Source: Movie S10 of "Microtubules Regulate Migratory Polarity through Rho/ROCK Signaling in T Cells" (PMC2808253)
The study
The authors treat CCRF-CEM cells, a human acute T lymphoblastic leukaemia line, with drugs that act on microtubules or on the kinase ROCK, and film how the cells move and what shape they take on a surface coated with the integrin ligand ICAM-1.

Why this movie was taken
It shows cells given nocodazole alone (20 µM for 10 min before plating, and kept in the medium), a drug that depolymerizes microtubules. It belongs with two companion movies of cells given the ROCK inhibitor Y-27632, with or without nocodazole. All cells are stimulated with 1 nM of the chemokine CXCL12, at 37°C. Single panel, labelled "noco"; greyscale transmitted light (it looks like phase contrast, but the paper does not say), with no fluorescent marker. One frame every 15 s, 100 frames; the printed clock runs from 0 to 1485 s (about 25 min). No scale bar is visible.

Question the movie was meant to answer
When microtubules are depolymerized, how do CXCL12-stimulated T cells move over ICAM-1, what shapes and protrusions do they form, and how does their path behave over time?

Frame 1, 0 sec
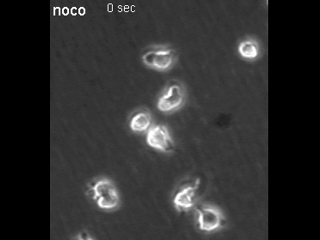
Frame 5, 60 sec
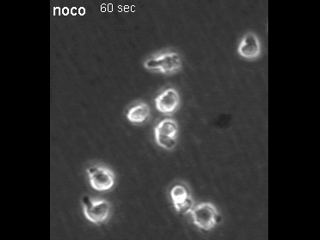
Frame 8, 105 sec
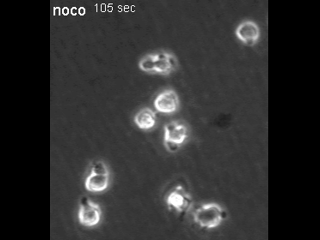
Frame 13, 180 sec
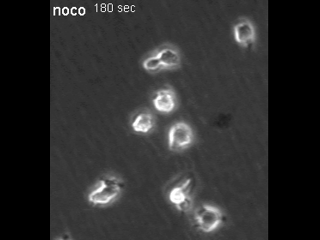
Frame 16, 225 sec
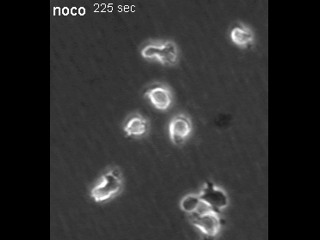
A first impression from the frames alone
A waist that repeatedly opens and closes for about nine minutes: possibly a cortical oscillator working in an adherent T cell. Seen: the cell stays a dumbbell from 0 to about 540 s. Its waist is tight near 240-300 s, open at 330 s, tight at 360 s and open again at 375 s. The dumbbell then collapses into one round cell, with the former lobe becoming the body by 585 s. The notes call this fluctuating contraction, but the repeats look roughly minute-scale and could be periodic. Established: lymphoblasts and other poorly adherent cells without microtubules can show periodic travelling cortical constrictions. Inference: the same actomyosin oscillator may run here on ICAM-1, with adhesion sometimes turning a stroke into travel, so reversals would be oscillator phases rather than random loss of polarity.

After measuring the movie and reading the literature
Long-lasting waist in one cell, no rhythm
In one T cell without microtubules, a waist lasted about nine minutes without any detectable rhythm in its width; near the end one lobe took nearly the whole cell and then lost it again within about a minute.

The first reader saw a waist that opens and closes for nine minutes in one nocodazole-treated T cell and suggested a cortical oscillator. The rhythm fails its test. In the 1 cell measured, neck width over 36 frames is 7.7 px, SD 1.2, and the named 'open' and 'tight' frames do not order as claimed (330 s 8.0, 360 s 9.0, 375 s 7.2 px). After removing one failed frame, no period stands above shuffled data (p=0.49 and 0.23). The same test finds added 45-180 s rhythms of 1.5 px in over 90% of trials, but 1 px in only about half or fewer. Small rhythms and those under 30 s stay open.

The waist itself is real. The cell is two-lobed from about 15 to 555 s and one round cell with a remnant by 585 s. The left share of its length hovers between 0.31 and 0.56 for most of that time, jumps to 0.68-0.84 at 480-525 s, and falls to zero by 585 s. I first called this a steady transfer. With noise memory allowed for, the trend holds over the whole span (p=0.004) but not over frames 6-31 (p=0.12), so only the late swing and fast return are kept, as one event in one cell. Lobe areas anticorrelate, which moving the dividing line alone would give; lobe brightness does not.

Similar emptying of a lobe past a waist is visible in one cell each of S3 and S5, and not in S7: 2 of 3 nocodazole-only movies opened. No clear case was seen in control S1, but the automatic comparison failed and its raw counts pointed the other way. A shape in S11, with ROCK inhibited, may be two cells. Specificity to nocodazole is therefore untested.

The best account is irregular bleb-driven shape change. The paper describes sequential blebs with cytoplasmic flow toward them, transient uropod-like protrusions and frequent turning. Figure 1D shows the two-lobed S5 cell, and Figures 2 and 4B show fixed nocodazole cells, some with two-part outlines; Figures 6, 8 and S1 add no waist or period. Contractions of suspended lymphoid cells after microtubule loss are known, and random contractility fluctuations can switch blebbing cells into movement. That contraction drives this exchange is inferred; nothing labelled was filmed. The classic lymphoblast oscillation paper could not be read. What is left as new is a modest description of one cell.

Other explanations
1. Periodic cortical oscillator or travelling constriction: about 8% (lowered). For: related drug effect in lymphoid cells; the neck moves along the cell and back once. Against: no period in 1 of 1 cell, with a test that finds 1.5 px rhythms in over 90% of trials; only one excursion. Not excluded: under 30 s, 1 px or less, irregular cycle length, or a period near 10 min.
2. Waist set by the nucleus or by patchy adhesion: about 10%. For: nearly constant neck width. Against: neck shifts about 20-30 px in the field over 500 s (hand-seeded positions), so not one fixed substrate site. Nucleus not visible; not tested.
3. Two touching cells or a stalled division: about 5%. Against: one lobe shrinks to a remnant on each side in turn and the end product is a single round cell.
4. Imaging: successive frames all differ. Edge-line merging at low resolution probably produces much of the apparent open/tight flicker (inferred from checks disagreeing at 255 and 300 s). The remainder, about 7%, is unspecified.

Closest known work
Nearest: PMC2808253 (source, opened): same cells, drug and surface; bleb-based movement with cytoplasmic flow and loss of persistence. Left as new: only the description and timing of one long-lived waist and the absence of a detectable rhythm.
PMC2705188 (passages opened): nocodazole causes vigorous contractions of suspended DT40 B cells and detached NIH3T3 cells through RhoA. Differs: not adherent T cells. It cites Pletjushkina 2001 and Paluch 2005 (oscillations); neither opened.
PMC4328143 (passages opened): zebrafish progenitors; contractility fluctuations trigger a stochastic switch to stable-bleb movement with a belt-like cortical constriction. Differs: cell type and trigger.
PMC8982894 (passages opened): periodic cortical waves in mouse embryos, 80-150 s; a true periodic case, with a spectral peak.
PMC4709586 (abstract only): non-periodic oscillation of an actomyosin droplet.
Bornens 1989 (lymphoblast cortical oscillation without microtubules): from memory; not found, guessed id not in the collection. A lead only, so the key comparison for the oscillator idea was not read.

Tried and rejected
First period test kept failed frame 35 as zero, inflating noise; replaced by a check. My first reading of a steady 500 s transfer is withdrawn. Threshold silhouettes failed. Seedless edges picked wrong waists in several frames. Brightness as a height proxy went against antiphase filling. S5 silhouettes failed; S5 edge measure has misplacements, 42-49 px in most of 0-54 s, autocorrelation near 0 by 8 s, no later peak. Counts of two-lobed outlines: S3 59 of 732, S1 41 of 269 cell-frames, opposite to a nocodazole effect, but the outlines miss cells and include illumination bands, so unusable either way. Hand-seed error was not measured. S8, S9, S12 not opened (limit of five).

